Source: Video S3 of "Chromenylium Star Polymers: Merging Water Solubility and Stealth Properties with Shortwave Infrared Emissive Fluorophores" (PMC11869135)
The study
The authors make a shortwave infrared (SWIR) fluorescent dye, CStar30, a chromenylium fluorophore at the core of a star with five poly(2-methyl-2-oxazoline) polymer arms. They test its behaviour in water, in serum and in living mice, where it is given by tail vein or into the skin of the hind footpads.

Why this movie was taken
It is part of the single-dye imaging of the lymphatic system. A whole mouse under anaesthesia is filmed after intradermal injection of CStar30 in sterile water; the stated protocol is 50 µL in each hind footpad, 30 nmol in total. There is one greyscale panel, head at left and tail at right; brighter means more detected SWIR light. An InGaAs camera was used with 974 nm excitation and a 1100 nm long-pass filter. The paper gives 50–100 frames per second for the matching still images, taken 20 min after injection; the exact start time and frame interval of this file are not stated. No clock or scale bar is visible in the supplied frames. Strain not stated.

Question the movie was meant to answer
Does the dye signal in the lymphatic vessels change over time, and if so where, in what manner and how fast?

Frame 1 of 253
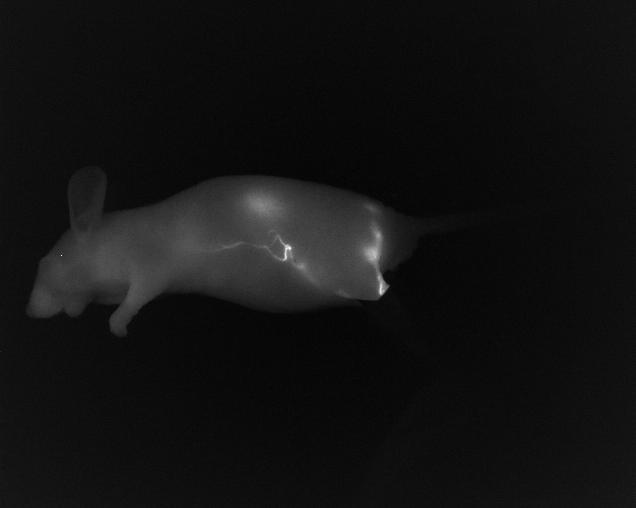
The system here is the superficial lymphatic drainage of the mouse hindquarter. Fluid and solutes from the skin enter blind-ended initial lymphatics through flap-like endothelial junctions, then pass into collecting vessels. In other studies, lymphatic muscle in the collectors' walls contracts rhythmically, often several times a minute, and intraluminal valves turn each squeeze into one-way flow through nodes and eventually back to the blood. Breathing and limb movement can add force, and anaesthesia can weaken the pump. CStar30 marks the fluid rather than the vessel wall, so its brightness reports how much dye each segment holds.

The dye has already travelled well beyond the footpads. It fills a tract along the hind limb, with a bright focus where the popliteal node is expected, and a branching path from the groin along the flank toward the axilla, probably the inguinal-to-axillary collector. The sharp dark edge at the limb suggests that the injected feet are covered. The hazy dorsal patch lies deeper, since its light is scattered; it is probably kidney, though a deep node is possible. The faint body-wide glow may include dye in the blood.

One frame cannot separate steady flow from pumping; that needs repeated filling and emptying at fixed points.

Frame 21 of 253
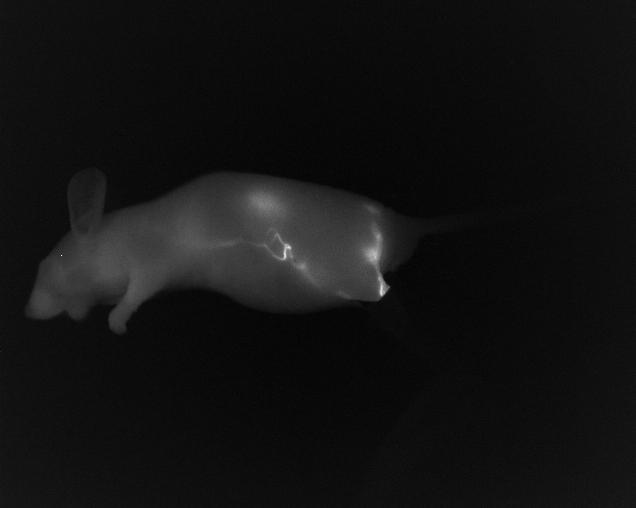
The mouse has probably just begun a breath. The trunk holds its shape until the last part of the interval, then the back rises and the underside of the chest lifts behind the foreleg, while the head shifts only slightly. A whole-trunk movement this abrupt fits the respiratory muscles better than lymphatic muscle, which would change the dye in one vessel segment without moving the body. A brief postural twitch remains possible until the movement repeats.

The flank collector redistributes a little dye before the trunk moves. The upper part of the bright bend dims while the dorsal branch of the loop brightens and looks more complete, all with the body still, so lymph is probably passing from the bend into that branch; tilt cannot explain it. The ventral arm of the loop, the bead on the groin side of the bend and the presumed popliteal focus keep nearly the same dye load. The path toward the axilla softens only as the chest lifts, so motion blur is the likelier cause there. The change is slow and small, so it shows flow without yet showing a pump stroke.

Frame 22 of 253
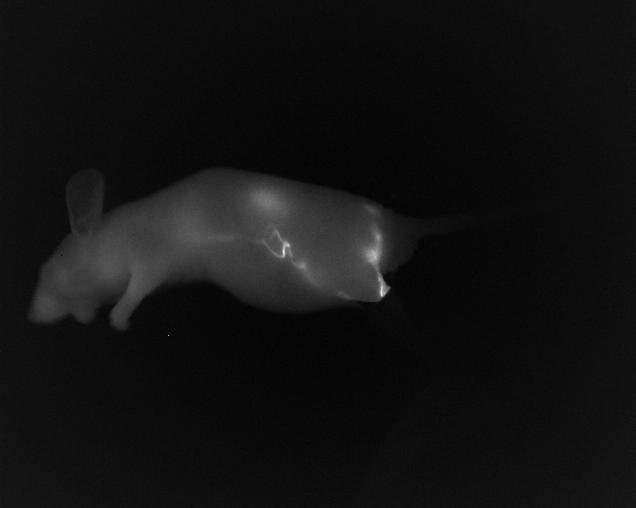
The mouse carries the breath-like movement further: the back arches higher, the underside of the chest lifts with it, and the head, which had barely moved before, is now drawn slightly back toward the trunk. Because back and chest underside rise together, the trunk is flexing as well as perhaps expanding. This could be a strong inspiration recruiting neck and trunk muscles, as in the gasping breaths known from deep anaesthesia, but a twitch is still possible until the movement repeats.

The flank collector is carried passively with the body wall. Its loop shifts up and forward with the presumed kidney patch, while the bright bend keeps its dye load. The stretch toward the axilla looks fainter where it leaves the loop, but tilt or blur of the moving chest could cause that, so it is not evidence of emptying. The hind limb barely moves, and its tract and presumed popliteal focus stay similarly bright, giving no sign of a lymphatic contraction there.

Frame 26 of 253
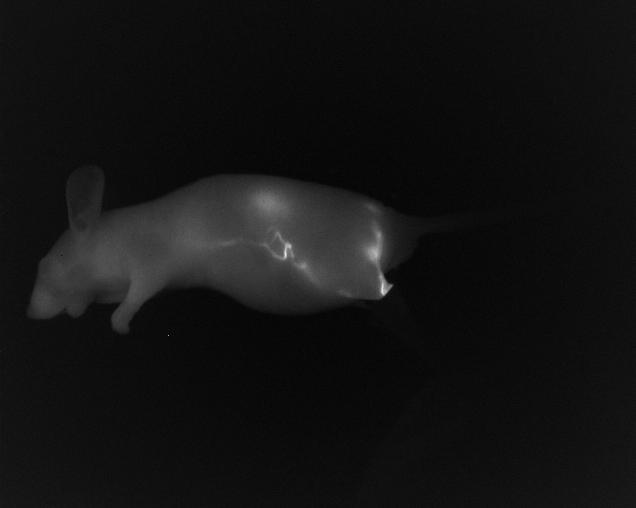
The mouse relaxes from the trunk flexion. The back and chest underside reach their highest point just after the interval begins, then sink together over the next few frames, more slowly than they rose. A quick rise and slower return would fit muscle contraction followed by elastic recoil, as in a gasp-like inspiration and passive expiration. The head lifts slightly and the throat opens out as the trunk lowers, so neck and trunk muscles are probably releasing together. One cycle still cannot exclude a twitch.

The flank collector follows the body wall back down. Its stretch toward the axilla is again traceable from the loop, which supports tilt or blur over emptying as the cause of its earlier faintness; refilling within these few frames cannot be fully excluded. The hind limb shifts slightly, changing the outline of its lower edge, but its tract and presumed popliteal focus stay bright. No dye bolus visibly advances, so this interval shows body movement without clear lymphatic pumping.

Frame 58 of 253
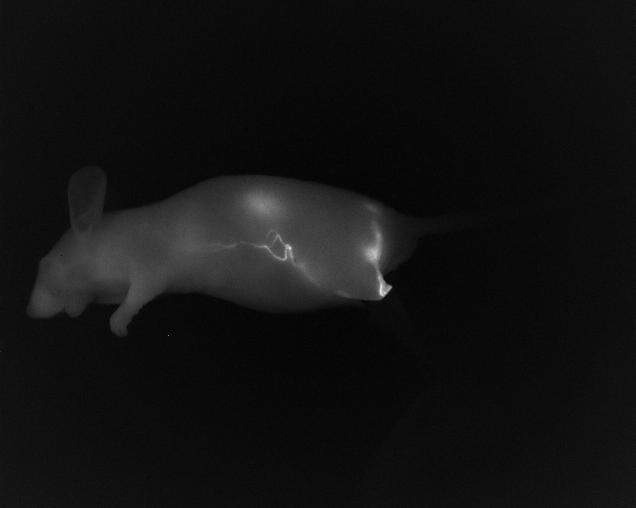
The flank collector now moves a load of dye forward past the bend, the first change that cannot be put down to a breath. With the trunk nearly still, the bead on the groin side of the bend fades steadily until about frame 50. The short limb between bead and bend brightens over about the first half of the interval, then levels off. Over the same frames the ventral arm of the loop dims and the junction where the loop joins the axillary path brightens. Upstream loss paired with downstream gain means lymph is being carried toward the axilla rather than fading in place. Lymphatic muscle probably squeezes the emptying segment while closed valves stop backflow, but passive drainage after the body movement could look similar, since neither wall nor valve can be seen. Refilling and repetition at the same place would favour pumping.

In the limb, the distal tract changes from one dominant line to several fine ones near the covered edge. The bright exposed area enlarges only as the body settles from the breath and then stays constant, so the leg probably slipped a little out of its cover; no lymph arrival is needed. The presumed popliteal focus stays bright.

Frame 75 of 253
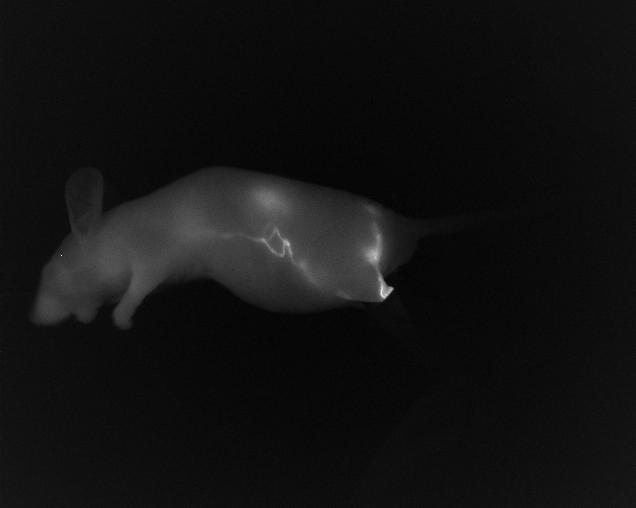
The mouse repeats the whole-trunk flexion, so an isolated twitch is now unlikely and a slow, gasp-like breath under anaesthesia is the better reading. The body stays almost still through most of the interval, then within the last few frames the back arches, the chest underside lifts behind the foreleg and the head tips down. This onset comes roughly 50 frames after the first, suggesting a brief inspiratory effort followed by a long pause; a third cycle would test that rhythm.

The flank collector keeps passing dye forward during the pause. The ventral arm of the loop continues to dim and the front junction of the loop continues to brighten, while the body is still, so this transfer does not need breathing to drive it. The bead on the groin side of the bend remains faint through the pause. It stands out again only as the back arches, so stretching or tilting of the body wall explains that better than refilling. The path toward the axilla softens with the same movement. The presumed popliteal focus stays bright, and the fine distal limb lines blend as the leg edge shifts, giving no clear limb pump stroke.

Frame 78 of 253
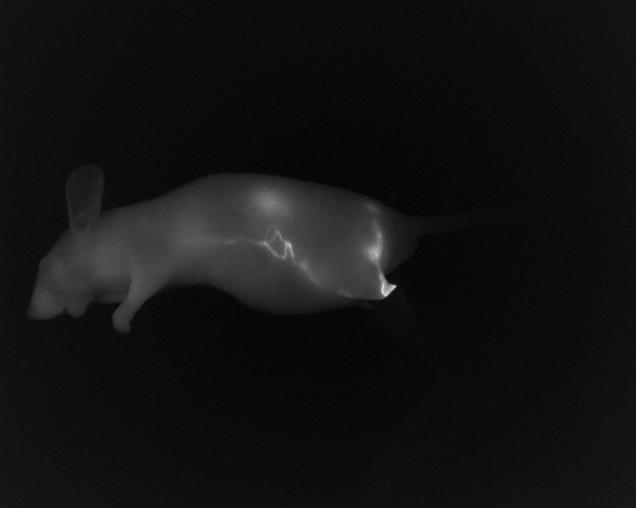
The mouse passes the peak of its second gasp-like effort and begins to relax. The back and chest underside hold their arch for about one frame and then sink over the next two, while the head lifts and the throat opens out again. This is the same order as in the first cycle, which favours a stereotyped breath (probably active inspiration, then elastic recoil) over random twitching.

The flank collector rides down with the body wall. Its thin dorsal branch, lost at the height of the arch, reappears within a frame, and the path toward the axilla sharpens as the trunk lowers. That is probably too abrupt and too tied to posture for refilling, so blur or tilt explains it better. The bead on the groin side of the bend stays distinct as the arch eases, but the body wall is still displaced, so this cannot yet be called refilling; a full return to rest is needed.

The distal hind limb is drawn up at the covered edge, and its fine lines merge into a broader glow. Skin movement explains this better than pumping.

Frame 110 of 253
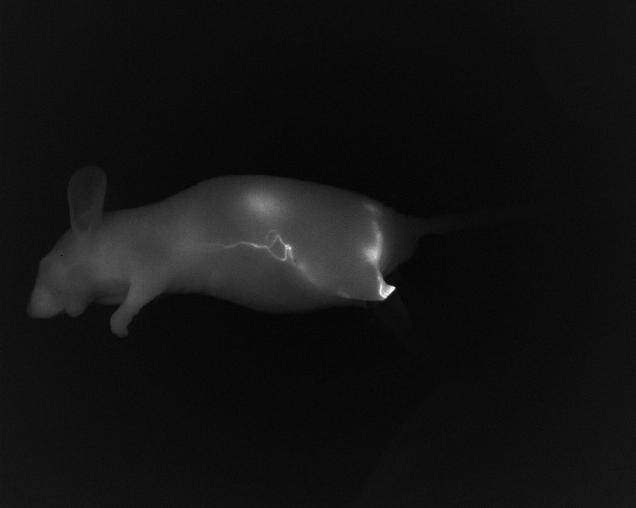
The flank collector now carries a compact packet of dye out of the loop and along the path toward the axilla. The trunk is nearly back at rest within about five frames. The stretch just in front of the loop then brightens to a maximum, and over the next 20 or so frames the brightest part shifts forward along the vessel while the loop junction behind it dims. Forward gain with loss behind is lymph moving from groin toward axilla, the direction valves would enforce. The packet advances smoothly with the body still, so breathing does not directly carry it; a contraction of the collector upstream is the likelier force, though the contracting wall is not seen.

The bead on the groin side of the bend shrinks as the body settles, but only back to a level slightly above that before the breath, so I read no second emptying there. The bend and the ventral arm of the loop regain a little dye, probably early inflow behind the packet.

The distal limb's fine, nearly parallel lines return as the leg settles, much as in the earlier pause. This posture-linked return weakens my suggestion of newly filled collectors and favours skin folding or limb rotation.

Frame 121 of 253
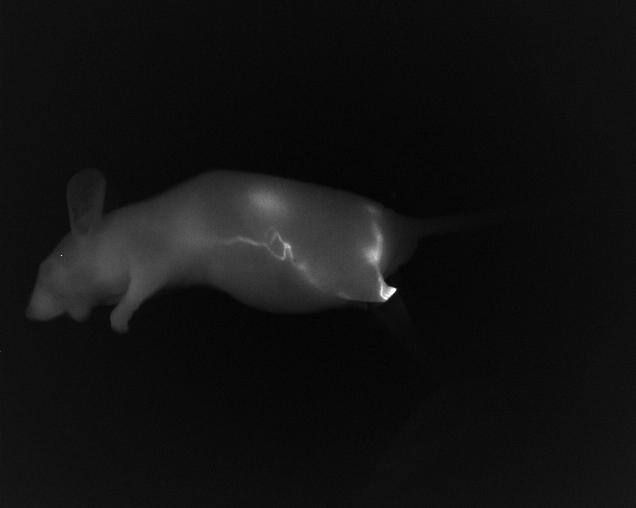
The flank collector keeps moving its dye packet toward the axilla while the segment behind it begins to refill. With the trunk at rest, the loop junction dims and the stretch ahead of it brightens, so the packet has left the loop. At the same time the bead on the groin side of the bend and the ventral arm of the loop become slightly brighter before the back moves. That refilling at rest cannot be breath-related tilt. Lymph is probably entering from upstream after lymphatic muscle relaxes, with valves keeping the forward packet from returning, though passive inflow remains possible.

The mouse starts its third flexion only in the last two frames, as the back and chest underside rise and the path toward the axilla softens. Onsets about 50 frames apart make this regular breathing; "gasp-like" was too specific, since the real rate is unknown. The packet was already moving through the whole pause before this breath, so its progress is not paced breath by breath.

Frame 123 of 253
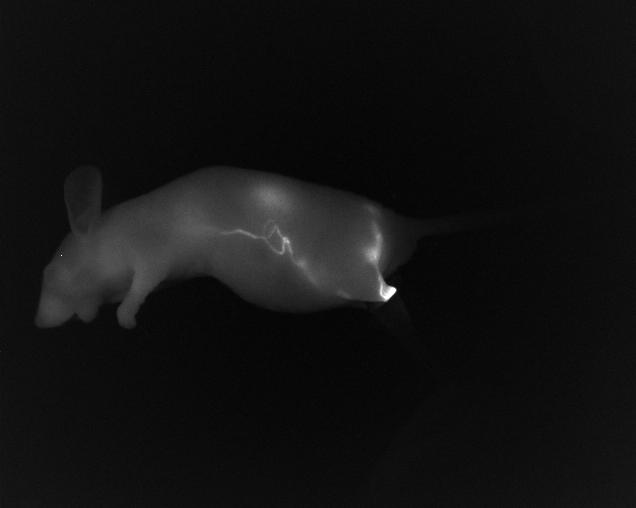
The mouse carries its third flexion close to full arch. The back and chest underside make most of their rise in the first frame and then slow, while the head continues to tip down and draw back toward the trunk. This matches the order of the earlier cycles, so respiratory and postural muscles are probably acting together in one regular effort.

The flank collector rides up with the body wall without clearly losing dye. Its thin dorsal branch softens during the fastest rise, then returns along with a sharp path toward the axilla while the trunk is still arched. My earlier notes left blur and tilt equally open, but this recovery favours motion blur. The groin-side bead that appeared before the breath persists through it, consistent with the refilling already inferred, but no bolus moves forward.

The distal limb's fine lines merge again as the leg shifts, further supporting skin movement, and the presumed popliteal focus stays bright.

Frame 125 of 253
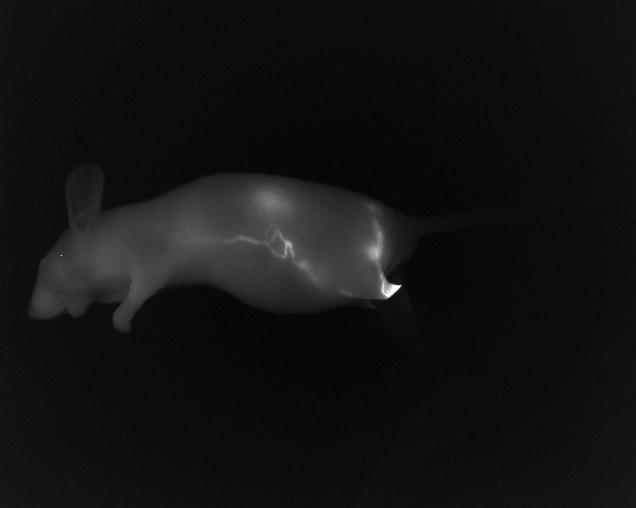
The mouse starts to relax from its third flexion, so the respiratory effort is again brief, followed by recoil. The back sinks over both frame steps while the head lifts and extends forward and the throat opens, as in the earlier relaxations. Inspiratory and postural muscles are probably releasing together, and elastic recoil of the chest and trunk returns the body toward rest. If the file kept the stated 50–100 frames per second, one cycle per roughly 50 frames would be about 60–120 breaths per minute; isoflurane-anaesthetised mice are reported at 40–45 when deep and 80–90 when light (PMC10769950).

The flank collector shows no new pump stroke. Its groin-side bead keeps its dye as the trunk lowers, so the start of recoil does not by itself empty the segment. The bright packet on the path toward the axilla rides with the body wall, and its own advance is too slow to see in two frames. The pause that follows will show whether the bead goes on filling.

The distal limb shifts at the covered edge and exposes more bright skin; its presumed popliteal focus stays bright, so this is movement, not lymph arriving.

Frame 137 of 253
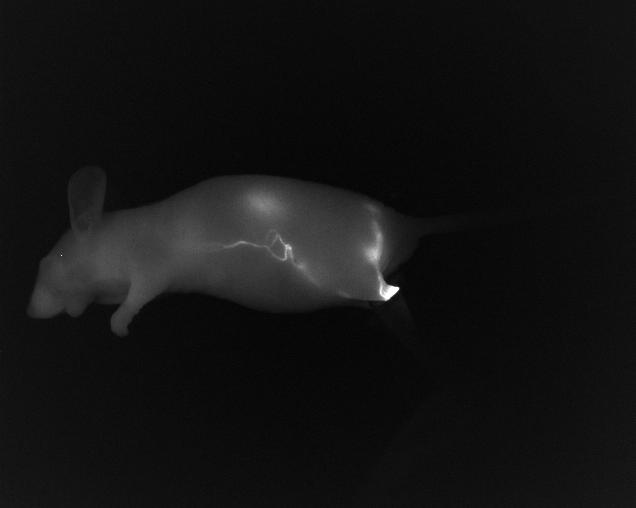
The mouse finishes its third breath and enters the pause. Its back and chest underside sink over about the first five frames and then hardly move, as expected if elastic recoil of the chest and trunk is ending with the inspiratory muscles relaxed.

The flank collector comes through the breath with its dye packet intact and further forward. The junction of the loop is now faint, while the brightest dye lies on the path toward the axilla, clear of the loop, and the dye ahead of it is rising. The packet neither fell back nor jumped with the chest movement, which fits valved one-way flow. Upstream, the bead on the groin side of the bend holds its dye and the ventral arm of the loop brightens slightly, so the segment is filling rather than starting another emptying. Recoil therefore does not squeeze it empty.

The distal limb lowers and its fine lines spread apart again, the same posture-linked change as before, while its presumed popliteal focus stays bright.

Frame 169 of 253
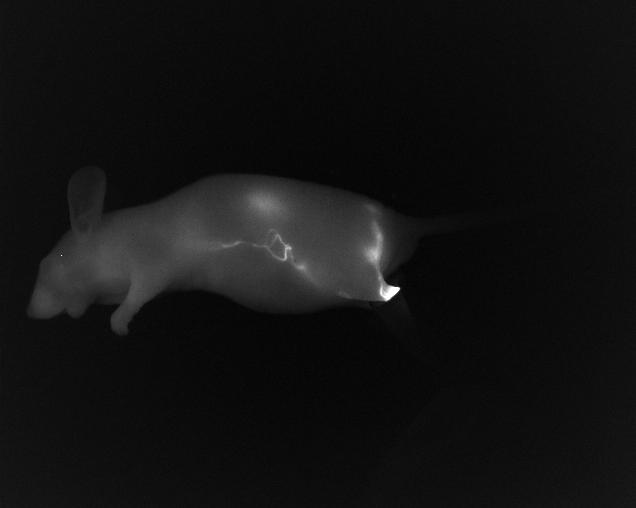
The flank collector refills its groin-side segment while the packet ahead travels on toward the axilla. With the trunk still, the bead below the bend brightens steadily and the ventral arm of the loop gains dye, as expected while lymph enters a relaxed segment. Further forward, the brightest dye slides along the axillary path, dims in the stretch it leaves and brightens the point where the vessel divides; two fine strands beyond that point begin to show more clearly. The packet has covered roughly an eighth of the nose-to-rump length in about 80–100 frames since leaving the loop, at a fairly even pace across a breath and two pauses. Lymphatic contraction with valves probably carries it, since body movement is brief and it advances during stillness, but continuing pressure from inflow could help.

The upper part of the bend dims as the bead fills, so the dye is unevenly shared along the collector at this stage.

The mouse begins its fourth breath only at the end, as the back and chest underside rise and the path toward the axilla softens. Onsets remain about 50 frames apart. The limb tract just beyond the presumed popliteal focus brightens slowly during the pause, which a breath cannot explain; dye may be accumulating there.

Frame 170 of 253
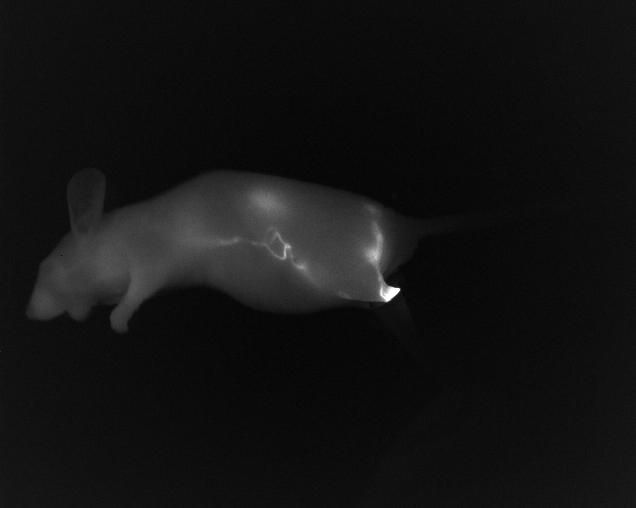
The mouse is in the fast rising phase of its fourth breath, as inspiratory and trunk muscles contract together. In one frame the back and chest underside rise by similar amounts and the foreleg lifts slightly, while the head tips down. This is the same order as the earlier cycles, so it supports a stereotyped respiratory effort.

The flank collector is carried with the body wall, but unevenly. Its axillary stretch and the presumed kidney patch rise visibly more than the bright bend, as expected if the movement is greatest in the chest and back and weaker toward the groin. That uneven motion probably explains why the axillary stretch softens while the bend stays sharp, so no dye loss is needed. The groin-side bead keeps its dye, as it did during the third breath, so inspiration does not by itself empty the segment.

The distal limb shifts only slightly and the presumed popliteal focus stays bright, with no sign of a lymphatic stroke.

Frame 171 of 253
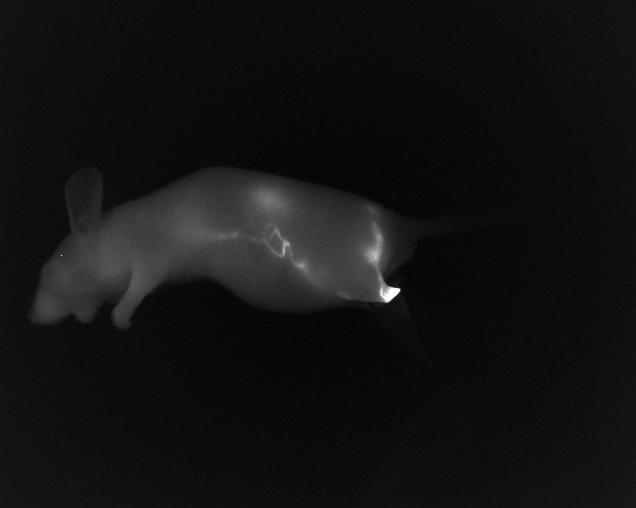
The mouse carries its fourth breath toward full arch, with inspiratory and trunk muscles still shortening. The back, chest underside and foreleg rise again. The ear moves slightly forward while the snout drops and moves back, so the head is rotating nose-down about the neck. My earlier description of it being drawn back toward the trunk is better read as this rotation, probably driven by the flexing trunk or neck muscles.

The flank collector rides up with the chest wall, and the short stretch joining the loop to the axillary path turns faint and broken within this one frame. The same place faded at the first breath and recovered, so motion blur or folding of the skin remains likelier than emptying; a real loss should persist once the trunk slows. The groin-side bead and presumed popliteal focus keep their dye, and the limb barely moves, so I see no lymphatic stroke.

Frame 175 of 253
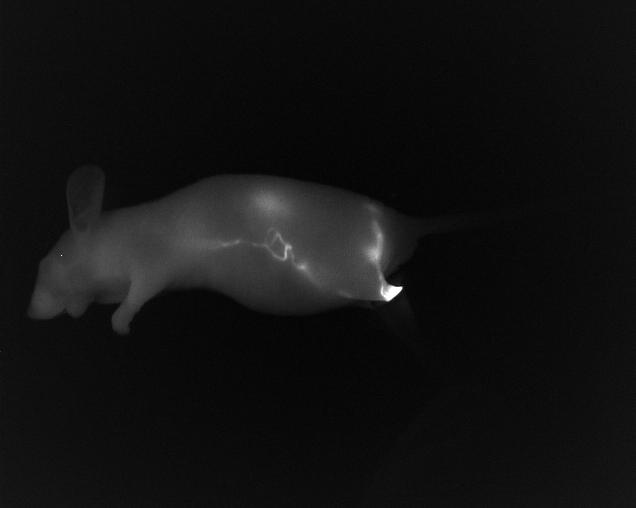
The mouse tops out its fourth breath and begins to relax, as inspiratory and trunk muscles probably let go and the chest and trunk recoil. The back rises only slightly more in the first frame step, then sinks over the next three. The head dips a little further at the peak, then rotates back up and the throat opens, the same order as in the earlier relaxations.

The flank collector passes the test set in the last note. Its faint link between loop and axillary path is traceable again as the trunk stops at the peak, breaks up once more as it starts down, then returns. Such a gap follows the speed of the body wall, so motion blur explains it better than emptying; a skin fold would be expected to persist at full arch.

The groin-side bead keeps its dye, as at this stage of the third breath. The distal limb shifts and exposes more bright skin, but the presumed popliteal focus is unchanged, so I see no lymphatic stroke.

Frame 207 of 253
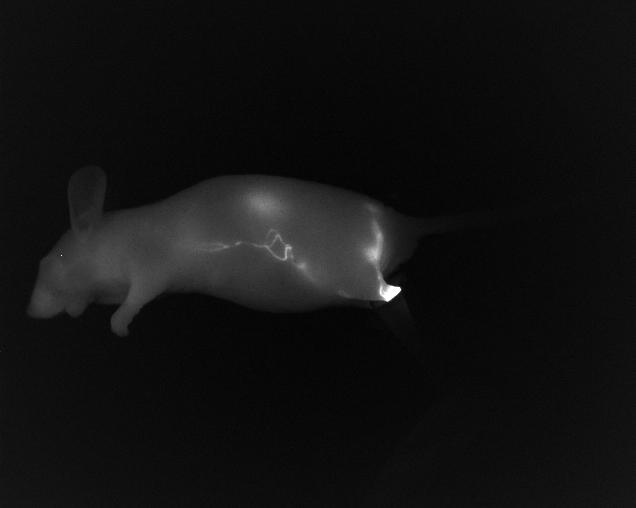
The flank collector drains its groin-side segment again and begins to load the vessel in front of the loop. The bead below the bend, very bright after the breath, loses dye gradually through the whole pause, while the junction in front of the loop brightens. With the trunk still, this repeats the earlier emptying and forward transfer, which favours a cycle of filling and contraction in the collector over steady flow. The wall itself is not visible, so passive release remains possible.

Further toward the axilla, the first packet has thinned out. It leaves two small bright spots with a faint gap between them, probably dye held in wider places such as valve sinuses, and the vessel beyond them shows as two fine strands. These strands are brighter than in earlier pauses when the trunk was equally still, so dye from the packet has probably spread into parallel collectors, rather than blur having hidden them.

The mouse finishes its fourth relaxation mostly within about five frames and then barely moves. The distal limb's fine lines separate again as the leg settles, and the presumed popliteal focus stays bright.

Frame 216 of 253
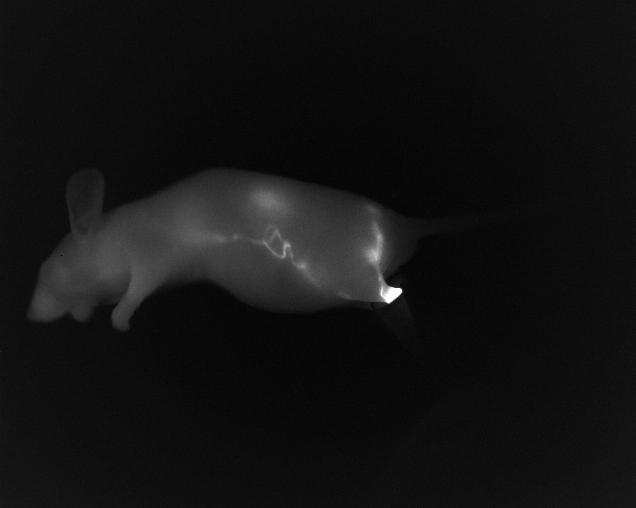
The mouse begins its fifth breath, so the respiratory rhythm is holding. The trunk stays still until about the last three frames, then the back and chest underside rise, slightly at first and then steeply. The head tips nose-down with the ear moving forward, as inspiratory and trunk muscles probably contract together again. Onset is again just under 50 frames after the last.

The flank collector changes little in this short interval. The groin-side bead stays slightly fainter than earlier in the pause and the loop junction stays slightly brighter, so the transfer forward is continuing slowly, without a sudden squeeze. The bead looks distinct as the breath starts, but movement prevents reading that as refilling. The two axillary strands merge and the link to the loop fades only as the chest rises, consistent with motion blur.

The presumed popliteal focus is unchanged, while the bright skin at the covered edge shifts slightly with the leg.

